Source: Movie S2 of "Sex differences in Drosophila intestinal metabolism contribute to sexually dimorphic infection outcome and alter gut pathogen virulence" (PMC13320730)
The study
The authors feed adult male and female Drosophila melanogaster the intestinal pathogen Pseudomonas entomophila mixed with sucrose, and compare how the two sexes and their guts respond.

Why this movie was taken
It belongs to an ex vivo assay in which guts are recorded in Schneider's medium and their contractions counted. This one is a gut from a female of the w1118 iso lab strain, 1 h after exposure to P. entomophila. Separate movies show a sucrose-fed female and males under both conditions. Single panel, greyscale transmitted-light appearance; no fluorescent marker or dye is mentioned for this assay, and the gut region is not stated. 61 frames, about 1 s apart, cover 1 min (printed clock 0 to 59.989 s); playback is 30 s at 2 frames per second. Scale bar 100 µm, bottom left.

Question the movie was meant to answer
Does the isolated gut move or contract during the minute recorded, and if so where, how often and how strongly?

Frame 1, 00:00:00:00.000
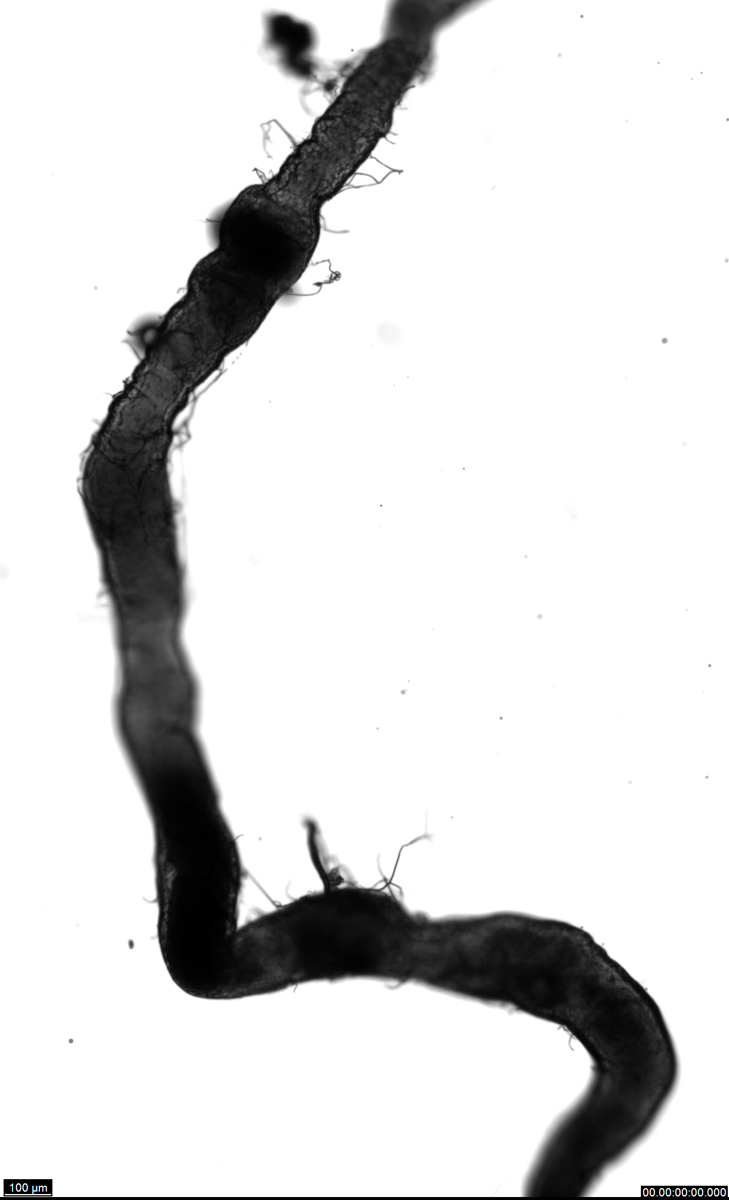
The system is an isolated fly gut, probably mostly midgut, though the region is not stated. Its tube is an epithelium of absorptive enterocytes, hormone-secreting enteroendocrine cells and progenitors, wrapped in circular and longitudinal visceral muscle. Circular fibres narrow the lumen and longitudinal fibres shorten the tube, so coordinated contractions mix and propel contents. Branched tracheae, which supply oxygen, still cling to the wall, with loose ends where dissection probably tore them.

Removed from the body, the gut has lost brain input and circulating hormones, so active movement must come from the muscle itself, from local hormones or from any nerve cells left on the gut. In other work on flies, some ingested bacteria make enteroendocrine cells release the peptide DH31, which contracts longitudinal fibres and helps expel microbes (PMC6138423). P. entomophila acts differently: in females it suppressed defecation and gut contractions in a similar ex vivo assay, partly through a pore-forming toxin (PMC13671641). It can also damage the epithelium and block its protein synthesis. The movie asks how motile this female gut is 1 h after exposure.

The gut now appears intact, with a continuous wall and uneven calibre: a dense swelling adjoins a narrower, scalloped stretch, and other opaque stretches alternate with paler ones. The swelling may hold packed contents, with circular muscle contracted beside it, but fixed regional anatomy or a thicker wall could look the same. One frame cannot separate active contraction from resting shape.

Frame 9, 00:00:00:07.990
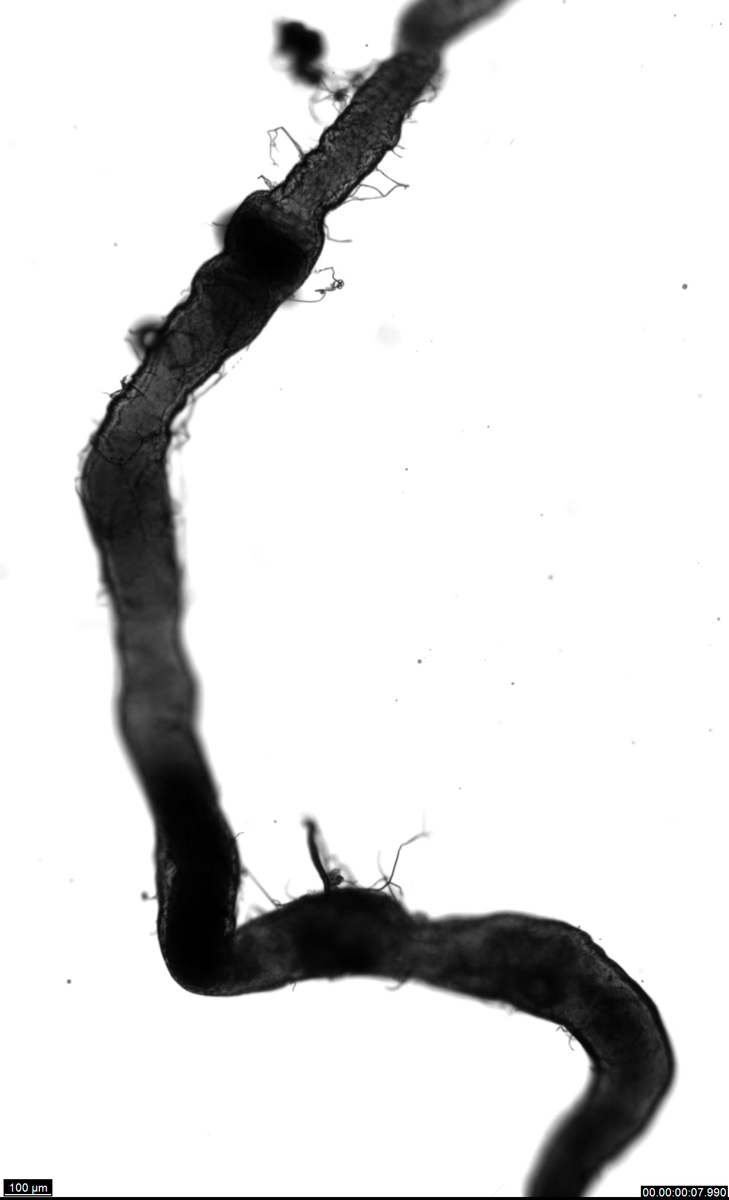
No muscle contraction is evident in these eight seconds, although one end of the gut swings slowly. The narrow scalloped stretch next to the swelling tilts sideways from the first two seconds onward and stays displaced, its far end moving about 35 µm, or roughly a quarter of its own width. The swelling shifts only slightly, and the rest of the tube, including both lower bends, stays in place.

The scalloped stretch changes length by less than 1% as it tilts, and its motion is gradual rather than a brief pull. A passive pivot about the swelling, or a tug from gut beyond the field, is therefore more likely than longitudinal shortening, though slightly uneven tone on the two sides could bend it too. Suspended particles drift partly in the opposite direction, so medium flow alone is an unlikely cause.

No ring of narrowing forms or travels, and the swelling keeps its size and opacity. Circular muscle is therefore not visibly propelling contents, and the scalloped calibre now looks more like resting shape or sustained tone than a passing contraction.

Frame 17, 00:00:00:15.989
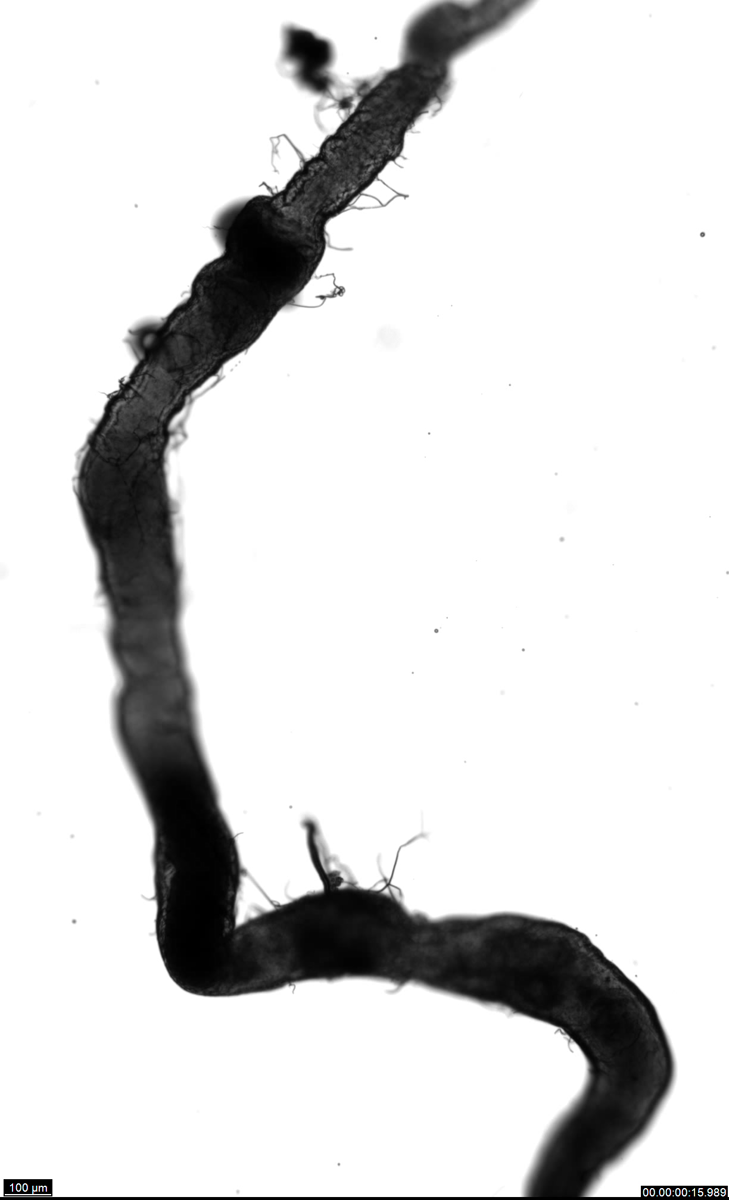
Circular muscle now probably produces a weak, local squeeze, the first sign of it in this gut. In the pale stretch just before the dark-filled lower bend, the wall draws in late in the interval and faint transverse creases cross the tube, leaving a shallow waist. A slight buckle from longitudinal shortening could look similar. The dark contents next to it do not visibly advance, so the squeeze is not yet propelling material.

The scalloped stretch and the lobe beyond it keep shifting slightly, now partly toward the swelling, which itself rocks a little and shows more of an out-of-focus shoulder on one side. This fits weak longitudinal pull or a tug from gut beyond the field. Particles drift along a different path, which again argues against simple flow.

The lower bends stay put. Activity remains patchy, as expected if separate muscle patches act with little coordination, but one late waist cannot show whether a rhythm exists.

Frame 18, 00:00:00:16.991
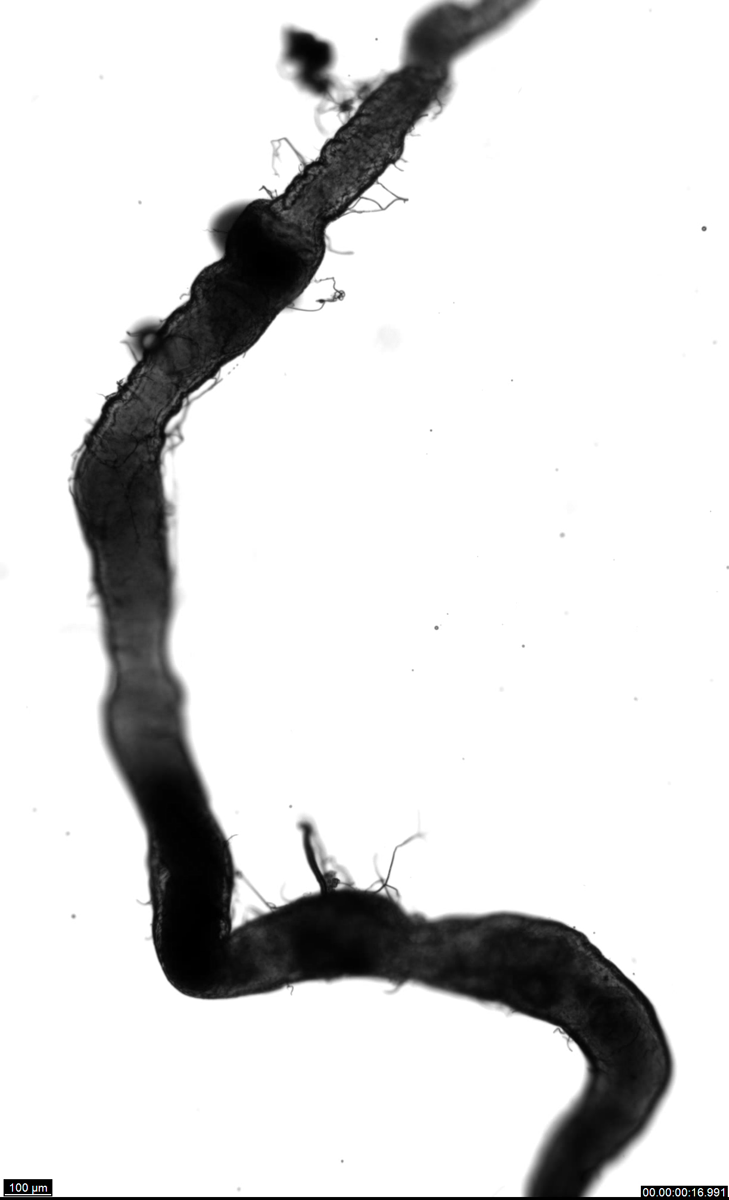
Circular muscle tightens its squeeze in the pale stretch before the dark-filled bend. Within one second the ring shifts roughly 30–45 µm away from the dark contents, leaving a waist about 15% narrower than the tube at rest, and the wall between waist and contents rounds out into a clear bulge. Narrowing on both sides beside a fuller segment fits a ring contraction displacing fluid locally, and makes buckling alone less likely. The dark contents keep almost the same front along the tube, so little is being propelled, and so short a step does not establish a peristaltic wave.

The gut between the upper bend and the dark contents lengthens by about 18 µm as the ring tightens, while the dark-filled limb shortens slightly and slides toward the lower bend. The whole limb bows sideways too, the pale stretch most, tracheae included. A squeezed tube with little loss of volume must lengthen, and bows if its ends are held, so circular muscle alone could cause the bowing; longitudinal shortening here is not needed and does not fit the lengthening. Free particles barely shift, so flow is an unlikely cause. The lower bend, scalloped stretch and swelling shift only slightly.

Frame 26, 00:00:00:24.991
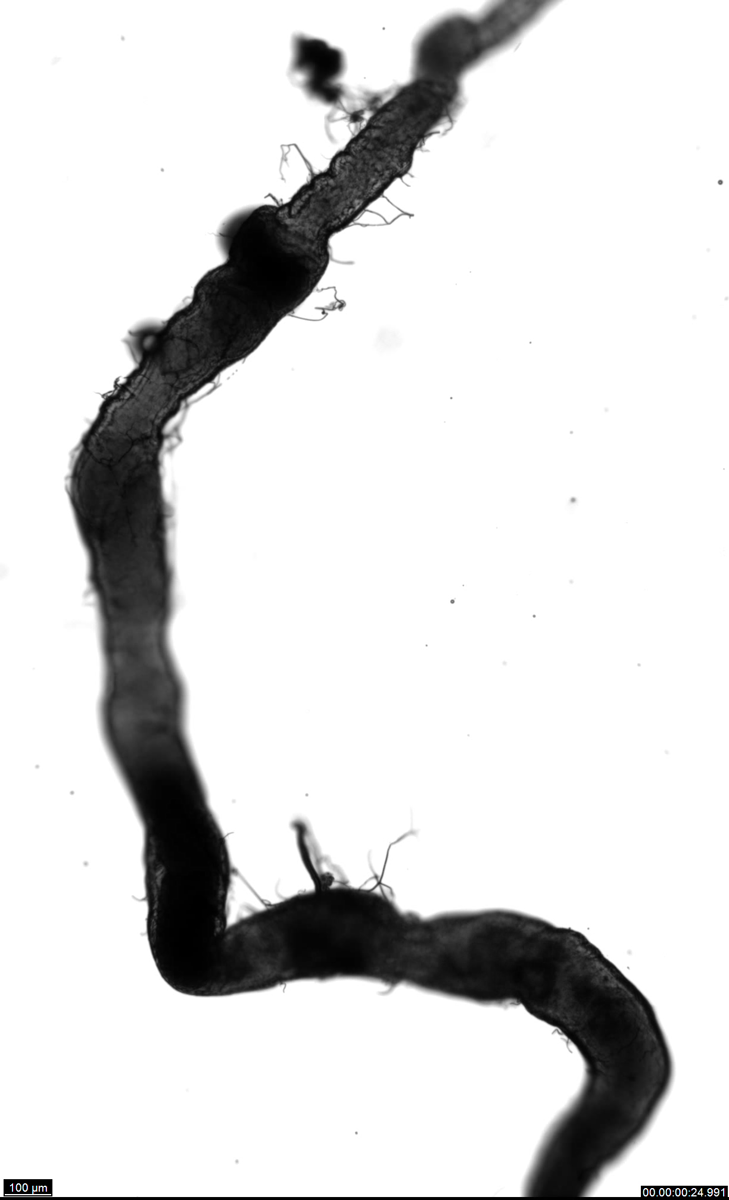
Circular muscle in the pale stretch relaxes, completing the first squeeze-and-release seen in this gut. The waist is still present a second after its peak, becomes shallower over the next few seconds and is now only a faint indentation. It fades in place, so the ring stops after its first small step, and the front of the dark contents barely moves, so the squeeze probably mixed a little fluid locally. The gut between upper bend and dark contents loses most of the length it gained, and the contents' end of the dark-filled limb slides back along its axis, as expected of elastic recoil, although the sideways bow persists.

The scalloped stretch meanwhile pivots sideways about the swelling, its far end moving most, while particles drift partly the opposite way. A passive swing or a pull from gut beyond the field remains likely. The swelling keeps its shape.

In the last two seconds a second site contracts in the limb entering the last bend. The wall puckers on both sides, the tube narrows by about 14% and the neighbouring wall rounds out by about 5%, while the contents look rearranged. The limb leading to it is pushed about 10 µm away from the last bend, again as expected when a circular squeeze lengthens the tube. Activity is therefore patchy, with separate muscle patches acting at different times.

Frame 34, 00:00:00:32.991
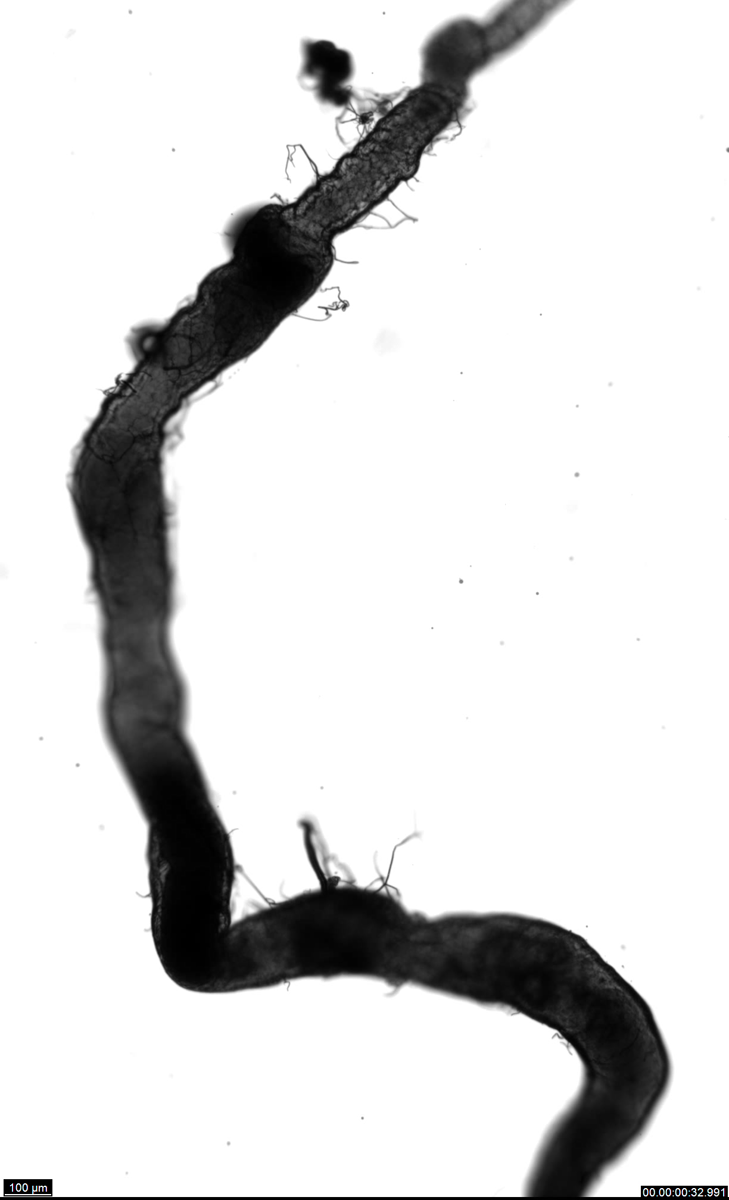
The circular muscle in the limb entering the last bend relaxes, completing the squeeze at this second site. The waist eases steadily from about 14% to about 4%, the puckers smooth out, the wall regains a rounder outline and the dark contents look slightly rearranged, without advancing clearly. As in the pale stretch, release is much slower than the onset.

The dark-filled limb and the start of the next limb shift gradually back toward the last bend, by at most about a tenth of a tube width at the tracheal stalk, with much of the stalk's movement in the first few seconds. The last bend stays put, and the shift undoes the lengthening seen as the ring tightened, so elastic recoil explains it without longitudinal contraction. Free particles drift mainly along another direction, making simple flow a less complete explanation. The scalloped stretch also shifts again, its far end more than the swelling.

In the pale stretch, the wall creases slightly beside the dark contents, narrowing the tube by only 2–3%, and no full ring re-forms. Circular muscle has therefore not clearly repeated its squeeze there within these eight seconds, and motility remains weak and local.

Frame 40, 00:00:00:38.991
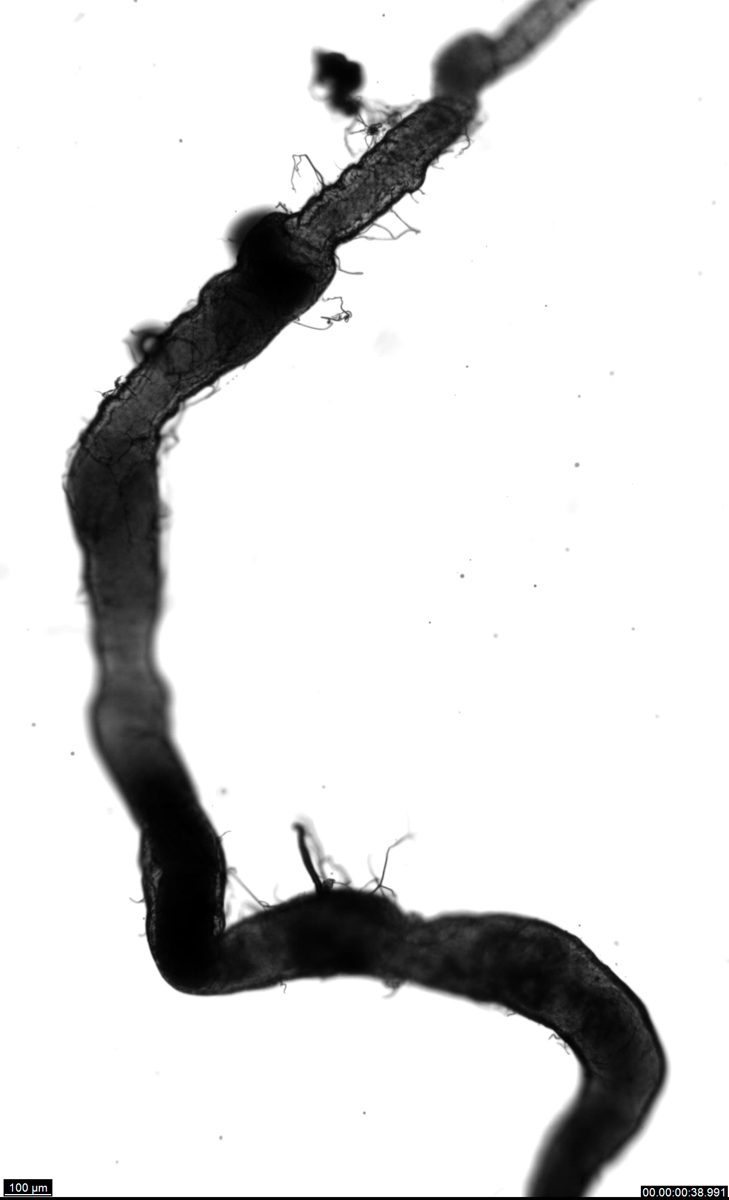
Circular muscle in the pale stretch squeezes again, the first clear repeat at about the same site. The wall changes little for roughly three seconds, then draws in on both sides over the last two or three, narrowing the tube by about 15%. As in the first squeeze, the ring starts nearer the dark contents and shifts about 45 µm away from them within a second. The segment between waist and contents then rounds into a bulge, and the contents' front hardly moves along the tube, so the ring again shifts fluid locally.

As the ring tightens, the gut between upper bend and dark contents lengthens by about 24 µm, the dark-filled limb shortens slightly and the pale stretch bows sideways, with both neighbouring segments following less. This repeats the earlier pattern and again fits lengthening of a squeezed tube between constrained ends. The scalloped stretch also pivots, while the last bend nearly holds still.

The two squeezes are a little over 20 seconds apart, which hints at a slow local pacemaker, but two events cannot establish a rhythm.

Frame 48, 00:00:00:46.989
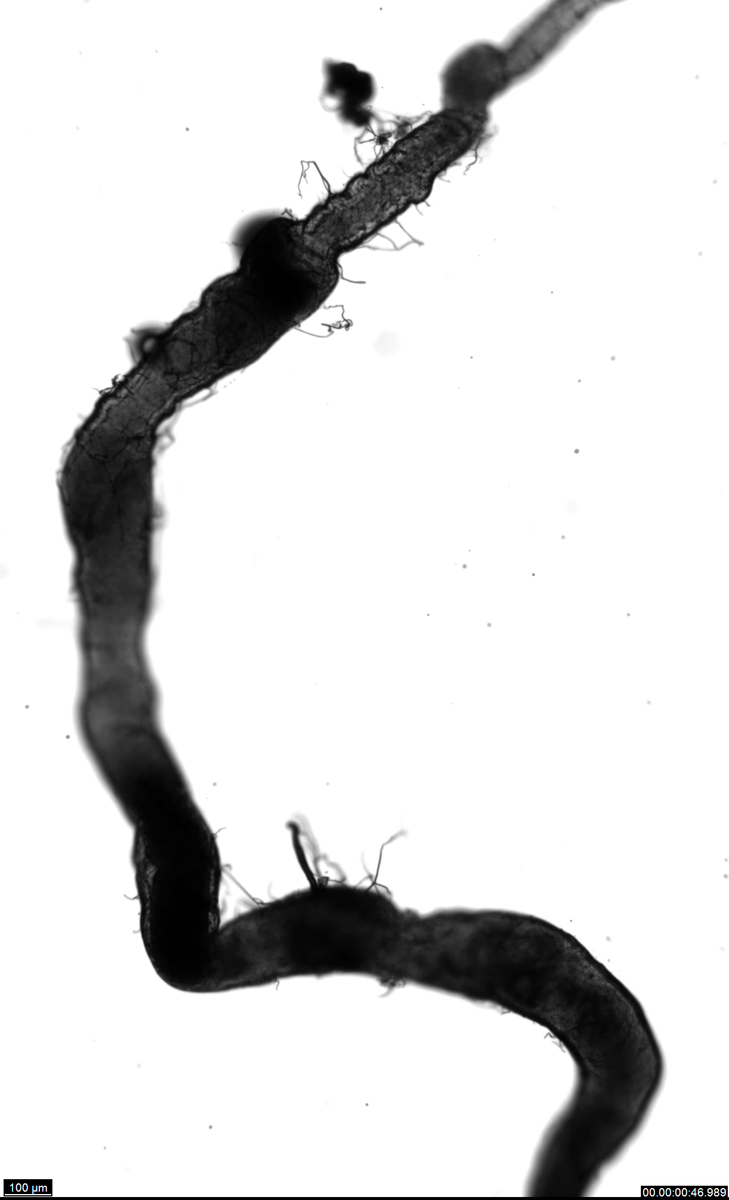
Circular muscle in the pale stretch squeezes a third time, before the second squeeze has fully released. The waist loosens from about 15% to 8% narrower than rest over the first two seconds. Near 42 s a fresh narrowing then appears closer to the dark contents, and by 43 s it has shifted roughly 45 µm away from them and tightened to about 13%. A second later the bulge beside the contents narrows slightly as well, so this contraction spreads over a longer stretch than before. It then loosens slowly and a waist of about 8% remains. The front of the dark contents barely advances, so the result is again local mixing rather than propulsion.

The third squeeze peaks only about four seconds after the second, against some 22 seconds between the first two, so the same patch is repeatedly active but not evenly timed.

As the ring tightens, the gut from upper bend to dark contents lengthens by another 11 µm or so and the pale stretch swings farther in the direction it had already bowed, which is the opposite of recoil. At nearly the same moment the scalloped stretch pivots about the swelling, its far end moving most, while nearby particles drift largely the opposite way. Force transmitted along the tube could link these movements, but a pull from gut beyond the field is also possible. The swelling keeps its shape, and the last bend shifts only slightly.

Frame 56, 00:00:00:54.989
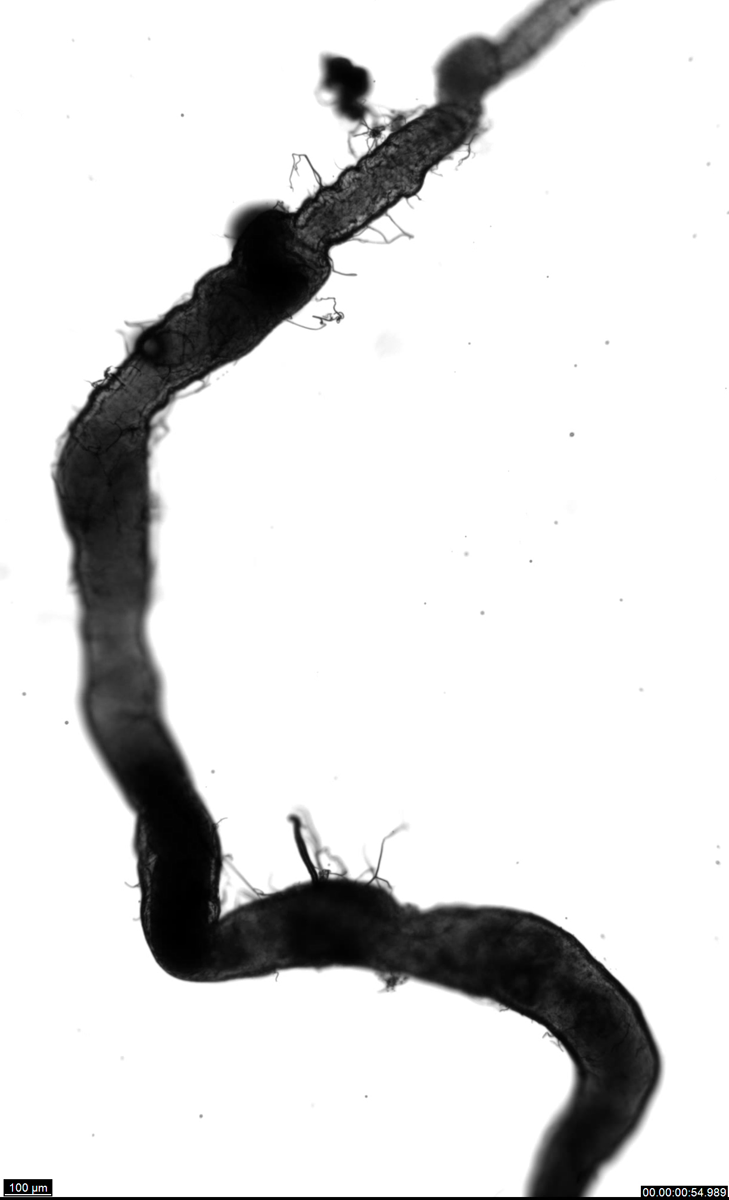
Circular muscle relaxes slowly after the third squeeze and starts no new one in these eight seconds. The remaining waist in the pale stretch eases from about 8% to 5% narrower than rest, and the dark contents keep their front. The earlier squeezes were unevenly spaced, so the pause says little about when the next might come.

The gut between the upper bend and the dark contents shortens by about 15 µm, giving back length it gained during the squeezes. Elastic recoil as circular tension falls would explain this; an even drift would not change the length.

Most of the tube, from the scalloped stretch to the dark-filled lower bend, also shifts slightly, by roughly a tenth to a fifth of a tube width, while the last bend nearly holds. The wall between the swelling and upper bend slides or rolls against the small round body beside it. Free particles drift farther in broadly the same direction, so medium flow or slow settling may explain much of this shift. The swelling and scalloped wall keep their form, giving no sign of a propagating contraction.

